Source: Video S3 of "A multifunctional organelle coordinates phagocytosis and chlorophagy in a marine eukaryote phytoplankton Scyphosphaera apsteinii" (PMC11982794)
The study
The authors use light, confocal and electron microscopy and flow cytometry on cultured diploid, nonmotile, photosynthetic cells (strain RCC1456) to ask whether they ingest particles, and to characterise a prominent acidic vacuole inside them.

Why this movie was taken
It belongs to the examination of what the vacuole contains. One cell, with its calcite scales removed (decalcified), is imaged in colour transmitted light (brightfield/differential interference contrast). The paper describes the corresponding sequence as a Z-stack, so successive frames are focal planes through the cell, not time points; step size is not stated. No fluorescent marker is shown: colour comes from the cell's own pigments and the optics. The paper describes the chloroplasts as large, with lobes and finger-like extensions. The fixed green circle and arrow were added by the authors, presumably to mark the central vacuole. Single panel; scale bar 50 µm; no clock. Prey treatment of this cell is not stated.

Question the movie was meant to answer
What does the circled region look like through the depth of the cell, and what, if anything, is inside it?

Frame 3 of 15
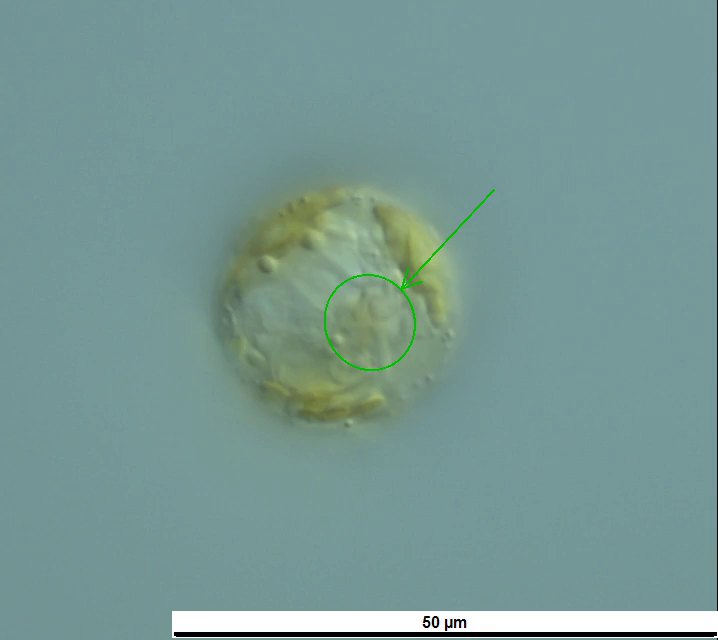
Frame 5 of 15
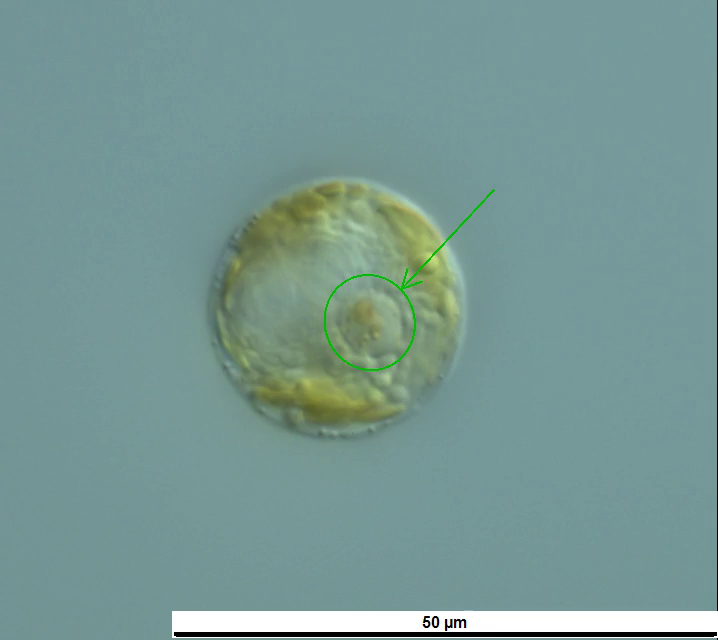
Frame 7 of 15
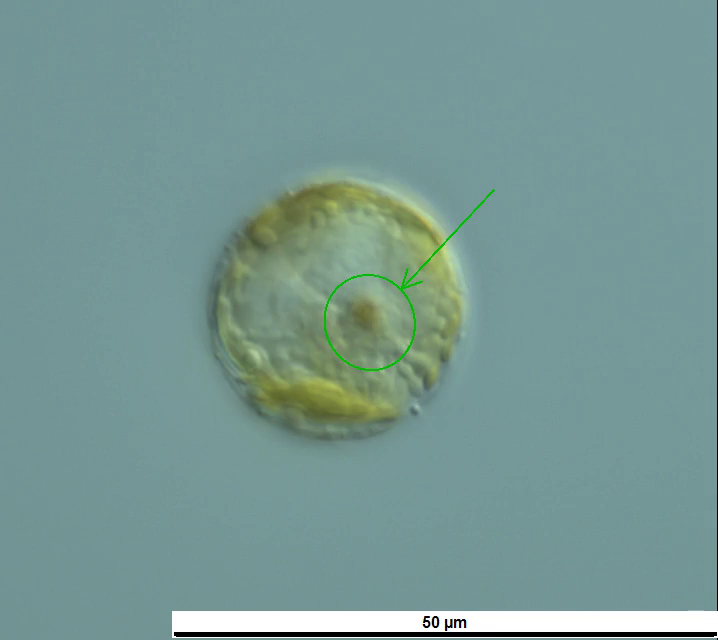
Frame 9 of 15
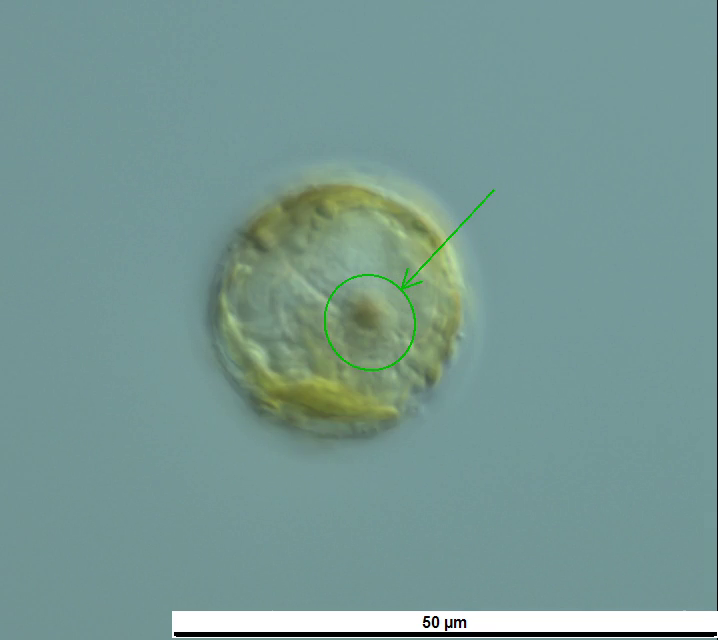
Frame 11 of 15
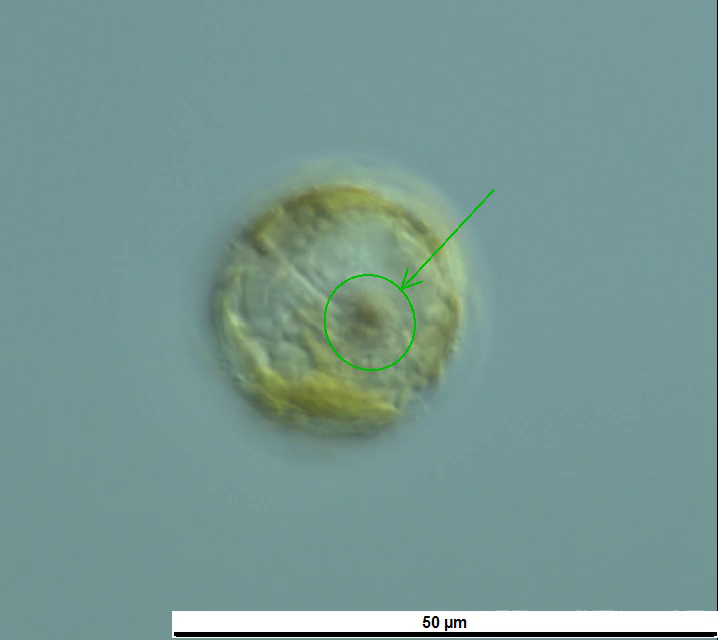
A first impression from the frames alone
One compact, brownish, two-lobed inclusion in a mostly clear vacuole. Seen: in frames 5-6 a body a little over 2 µm wide is sharp inside a rounded boundary about 6 µm across. It is browner than most of the plastid and slightly lobed, and it later defocuses almost in place. Inference: a single condensed pigmented remnant fits late digestion of one meal, or a turned-over piece of plastid, better than a lumen filled with mixed debris. A brown shift is known when chlorophyll loses magnesium in acid, so an acidic lumen could produce this hue, but neither pH nor pigment chemistry is shown. The off-centre position, with no clear gap resolved on one side, could also mean the body is tethered to the wall or has settled.

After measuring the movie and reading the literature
Brown plastid remnant inside an alga's digestive vacuole
In one cell of a marine alga, the round digestive compartment holds a small brown lump that the authors already identify as a piece of the cell's own chloroplast; it looks browner than the intact chloroplasts, but the colour alone cannot show that its pigment has changed.

Scyphosphaera apsteinii is a photosynthetic coccolithophore that also eats, and it keeps one prominent acidic vacuole. This movie steps focus through one decalcified cell. What follows is one cell, with no fluorescence or spectrum of the body in question.

The inclusion is real. In blue-minus-red optical density the main lobe is about 2 µm across (1.88-2.13 µm, frames 6-9) and moves only about 4 px while defocusing. The rim is about 5.8 x 6.3 µm by eye, the body about 1 µm off centre. It is not quite single: a smaller lobe and several yellow granules accompany it in frames 4-5.

The colour claim had to be narrowed. The vacuole region around the body has nearly the same hue index (0.259-0.276 against 0.269-0.304), perhaps from blur. The upper plastid is browner than the rest, and its brownest disc nearly matches the body in frames 7 and 9 (0.264 against 0.269; 0.274 against 0.281). Still, none of 64-69 body-sized plastid discs per frame reaches the body in frames 4-9, nor any of 31-37 matched for blue absorption, though discs overlap. Brightfield of the same cell also shows a brown body. So it is browner than typical plastid; cause untested.

Its identity is already published. Fig. 8a,b and Fig. S4a,b show this cell, and the movie legend calls the body a chloroplast fragment. Chlorophyll lies in the vacuole of 3 of 4 cells in Video S4, in varied forms, and the paper scores 34.0% of cells as chlorophagic over three experiments. Own-plastid remnant is the best explanation, about 80%, inferred from other cells. A pigmented meal remains possible because this cell's feeding is not stated. The reader offered both; off-centre position says nothing about tethering.

The paper places such vacuoles early, before proteolysis, and in the passages read does not discuss this hue. Altered pigment is one possible cause. PMC6775998 reports brown nonfluorescent granules accompanying chloroplast dismantling, including in the haptophyte Calyptrosphaera sphaeroidea, but cyclopheophorbide enols in only 2 of 12 haptophytes. Fragments in other S. apsteinii cells still fluoresce, and pigment ratio, packing or optics could shift camera colour. I put altered pigment at about 35%, and the stronger claim, past the early stage, at 20%. Absorption and fluorescence of the same body would decide.

Verdict: observation largely right; main finding in the source paper; low interest. What is left as new is a weak colour clue in one cell.

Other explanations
(1) Remnant of pigmented prey: about 10%. For: prey goes to the same vacuole and this cell's feeding is not stated. Against: the authors present this cell as chlorophagy; no prey outline resolved. Needs spectrum or EM; cannot be run here. (2) Other pigmented condensate, lipofuscin-like or carotenoid/lipid: about 5%. Unfed cells have dense granular material in this vacuole (Fig. S6), but TEM has no colour. (3) Living plastid lobe above or below the vacuole: about 3%. Against: no pigmented bridge seen, focus shared with the rim. The near match to the upper plastid colour weakens the colour argument against it. (4) Purely optical: about 2% for the body, since brightfield also shows it. A larger part of the hue index could be optical or blur, because the surrounding vacuole region shares it. For the hue alone: pigment ratio, packing or overlap can explain it without chemical change. Polyphosphate body: the paper shows it in a different compartment (Fig. 4). Tethering or settling: cannot tell from one static stack.

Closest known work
PMC11982794 (source, opened): same cell, same body, same identity. Left as new: only an uncalibrated hue comparison and the question it raises about stage. PMC6775998 (ISME J 2019, opened by passages), nearest other work: brown nonfluorescent granules form as chloroplasts are dismantled in chlorarachniophytes, euglenophytes and haptophytes, including Calyptrosphaera sphaeroidea; 2 of 12 haptophyte species had detectable cyclopheophorbide enols. Same: brown body linked to own-plastid breakdown in a haptophyte. Differs: other species, chemistry measured, granules nonfluorescent, no shared phagotrophic vacuole described in the passages read. PMC9122939 and PMC11269211 (prey uptake by small mixotrophs including haptophytes): search results only, not opened.

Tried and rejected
First segmentation with a wrong vacuole centre, discarded. Raw green-density segmentation was contaminated by grey shading; replaced. Two automatic rim fits failed, so vacuole size is by eye. First disc control left out the upper plastid, the region most like the body; repeated with it, which narrowed the colour claim. Late-meal remnant as preferred reading: not favoured. Tethering or settling: untestable. Late darkening as pigment: rejected, neutral grey. Searches for accumulation bodies (29), food-vacuole colour (33), haptophyte food vacuoles (34) and Euglena granules (39) gave no closer match.

